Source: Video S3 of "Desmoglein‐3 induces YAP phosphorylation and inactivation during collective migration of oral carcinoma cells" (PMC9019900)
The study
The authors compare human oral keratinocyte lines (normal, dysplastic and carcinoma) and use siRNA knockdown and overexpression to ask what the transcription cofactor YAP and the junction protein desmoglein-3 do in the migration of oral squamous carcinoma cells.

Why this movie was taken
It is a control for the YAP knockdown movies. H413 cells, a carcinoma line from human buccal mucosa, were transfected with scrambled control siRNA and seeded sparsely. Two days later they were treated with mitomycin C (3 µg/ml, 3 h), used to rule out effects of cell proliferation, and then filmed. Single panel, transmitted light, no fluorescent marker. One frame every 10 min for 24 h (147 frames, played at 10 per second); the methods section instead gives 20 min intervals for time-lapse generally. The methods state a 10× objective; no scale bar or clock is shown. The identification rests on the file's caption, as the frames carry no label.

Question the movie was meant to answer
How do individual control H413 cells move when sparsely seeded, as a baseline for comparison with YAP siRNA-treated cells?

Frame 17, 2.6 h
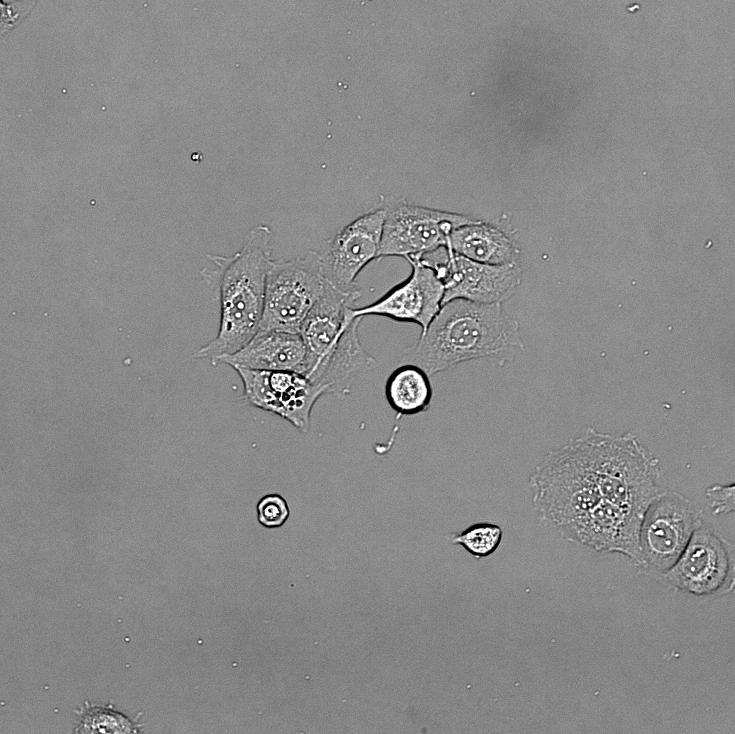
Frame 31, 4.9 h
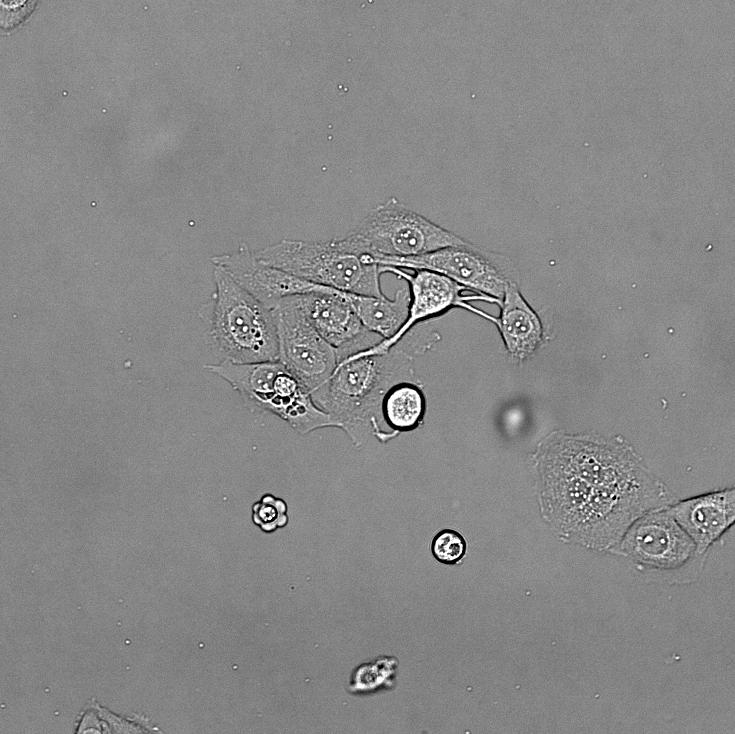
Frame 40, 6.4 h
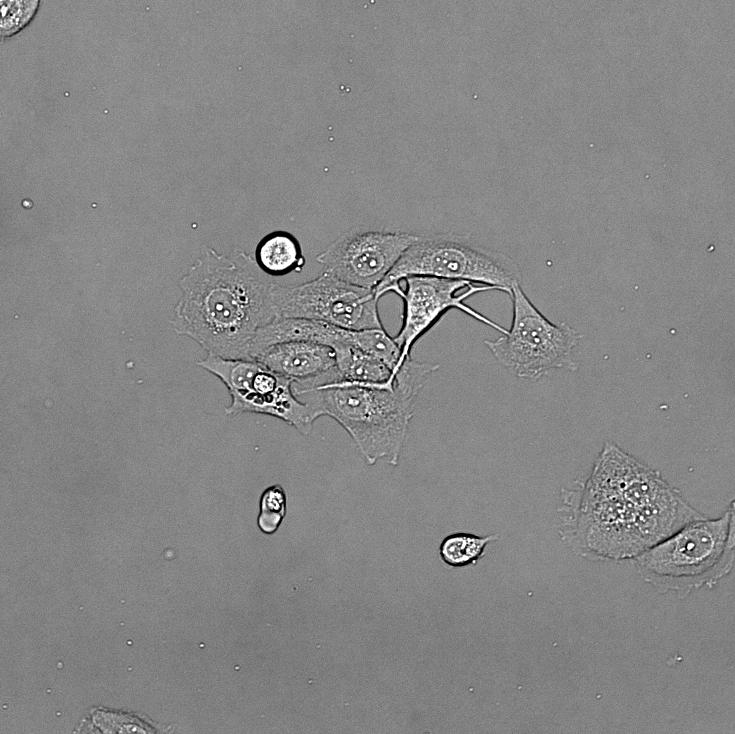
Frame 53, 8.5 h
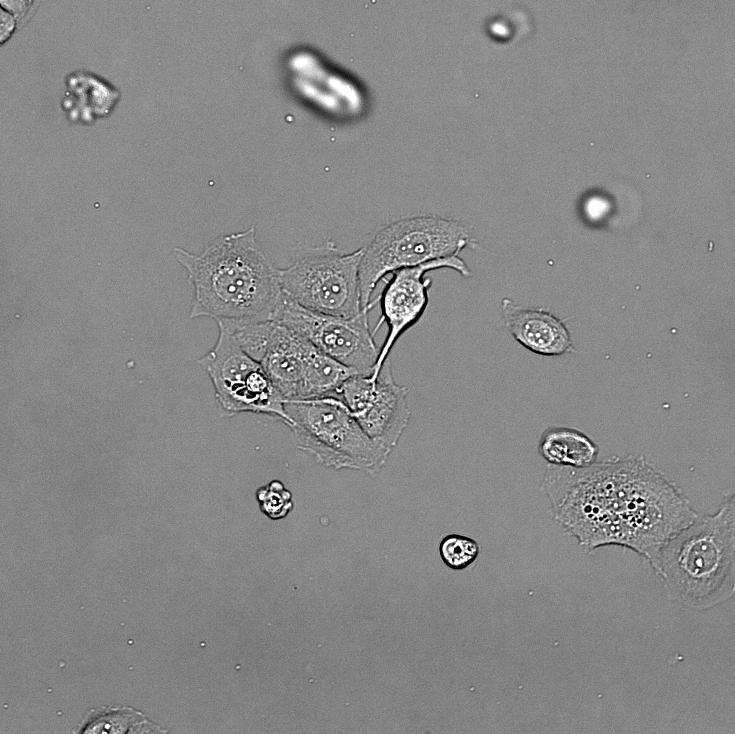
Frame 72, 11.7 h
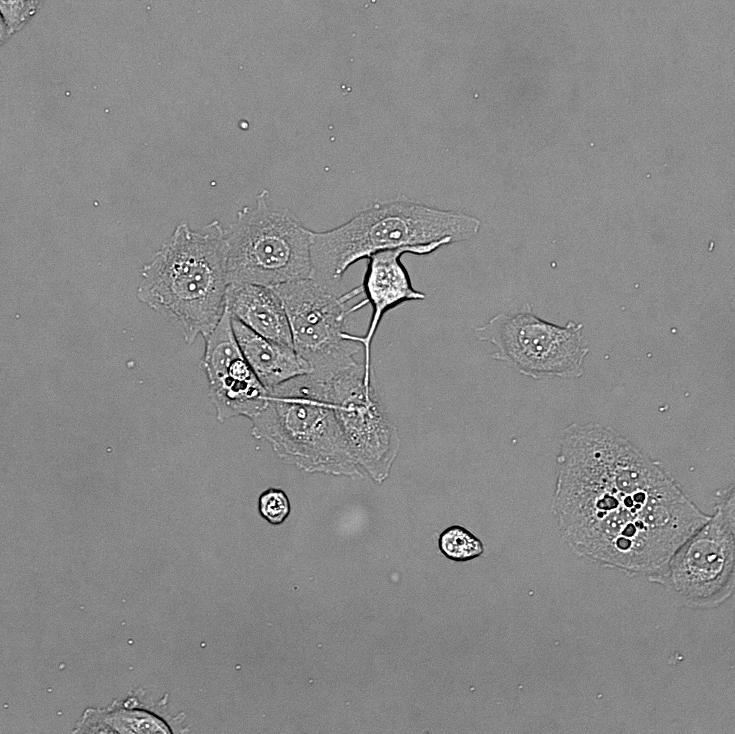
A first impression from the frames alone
A granular round body among the vacuoles appears tethered to an outside cell: possible incomplete engulfment or a cell-in-cell linked by a bridge. Seen: at 0 h the vacuolated cell holds a honeycomb of vacuoles with a granular patch beside it. By 2.0 h a sharp, round granular body sits there, and it persists to 24 h while the surrounding vacuoles fall from a honeycomb to a few large crescents. From about 15 h the stretched cell's process runs to this body, not just to the cell margin, and body, bend and tail move together late on. Established: carcinoma cells can engulf neighbours (entosis, phagocytosis), and sisters can stay joined by a persistent bridge. Inference: the body may be a partly engulfed cell or fragment still joined to the stretched cell, perhaps a former sister. That would explain a process that outlasts all neighbour exchange. A body lying on top of the cell, or an unrelated dead cell stuck there, would look the same.

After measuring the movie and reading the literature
Dead-cell-like body in a cancer cell, no lasting tether
In one vacuole-filled mouth cancer cell a small grainy ball sits beside the nucleus through the whole day of filming, perhaps a swallowed or stuck-on dead cell, and the arm of a neighbouring cell seems to reach it only in the last hours.

What decides this claim, enclosure and membrane continuity, cannot be tested in a single transmitted-light plane. The case is one body in one cell of one movie.

Seen: one H413 cell carries, beside its own nucleus, a compact granular body with a dark rim, next to a nest of vacuoles. It lasts to 24 h and the vacuoles become fewer by eye. It does not arise at 2 h: it is there in frame 1, deforms at 1-2 h and rounds up. Its rim radius falls from 13 to 10 px; background focus is steady, but the size control on other objects failed, so shrinkage is probable, not proven. It is much smaller than a rounded cell (21 px).

The claim that the body is tethered to the stretched cell is not supported. In 6 of 6 measured frames between 6 and 8 h the visible tip is 29-45 px from the body. Contrast in the gap is near background at frames 42 and 46, but frame 40 keeps a faint signal (16 against 73 on the process), so a thin thread is not excluded. The process then ends among the vacuoles and touches the body only at about 19-21 h.

Motion is mixed. Stepwise, the body follows the host nucleus (0.71, 0.58 in the last 4 h) better than the bend (0.64, -0.21) or an unconnected neighbour (0.37, 0.23). Against simple riding with the host, it moves 19 px round the nucleus in that time and takes a teardrop shape towards the process. It moves 34 px relative to the bend, so they do not move as one. A late pull is possible; it is inference.

The likeliest reading is a dying cell or fragment, swallowed by or stuck on the host (about 0.7). Death, foreign origin and enclosure are untested. One S7 case shows a rounded body becoming a similar one, untethered; a tethered body was seen in 0 of 5 other movies, three of them only sampled at four frames.

Fig. 2 uses these movies for tracking only; the passages, legends and other figures opened do not report the body. The nearest paper opened, on mitosis-driven entosis in adherent cells, and work on cell-in-cell figures in oral carcinoma cover the general idea. What is left is one unproven example; the lasting bridge is unlikely (about 0.08). A z-stack with a membrane dye would settle it.

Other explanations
1. On the dorsal surface (about 0.3, counted within the 0.7). FOR: strong rim, squaring and slide to the host's upper edge at frames 139-147. AGAINST: stays 19-23 px from the host nucleus in frames 100-147.
2. Partly engulfed cell or sister joined by a lasting bridge (about 0.08). FOR: teardrop and apparent continuity at frames 133-138, faint gap signal at frame 40, partly shared late x-velocity. AGAINST: 6 of 6 measured frames in 36-50 with a tip 29-45 px away, a changing anchoring point, bend velocity unrelated at frames 100-125. No division seen linking them. A thread out of focus is not excluded.
3. Host organelle: large autolysosome, inclusion or nuclear lobe (about 0.15). FOR: vacuole-rich host; vacuolated cells elsewhere. AGAINST: dense, granular, sharply rimmed, unlike the empty vacuoles.
4. Optical artefact (under 0.03): persists through 147 frames; focus index flat.
Remainder about 0.05: other.

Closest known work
Nearest: PMC5505699 (opened by passages), mitosis-driven entosis in adherent epithelial and cancer cells; a daughter enters a neighbour, and a midbody is seen between daughters at entry. Same: adherent cell-in-cell, sister idea; differs: entry filmed and stained, no 24 h tether. PMC9280122 (opened by passages): review of cell-in-cell events in oral squamous carcinoma with partial and complete engulfment; mainly histology. PMC10572403 (opened by passages): cell-in-cell figures in fixed OSCC HSC3 spheroids. PMC7563411 (abstract only): entotic figures. What is left as new: only one unproven H413 example with late contact by a neighbour's process; no new principle.

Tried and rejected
Bend tracking in a check jumped to a neighbour's nucleolus; redone with overlays. Smoothed velocity correlations (body-nucleolus 0.91, 0.57) replaced by unsmoothed ones. Automatic tip finder fails where ridges merge with vacuole walls or lose a faint stretch; only frames 36-50 used. Frame 12 segments of a check missed the process. Texture correlation of dead remnants and rim control on them drifted and are invalid, so pattern stability and shrinkage lack an object control. Phase-correlation drift replaced by specks.

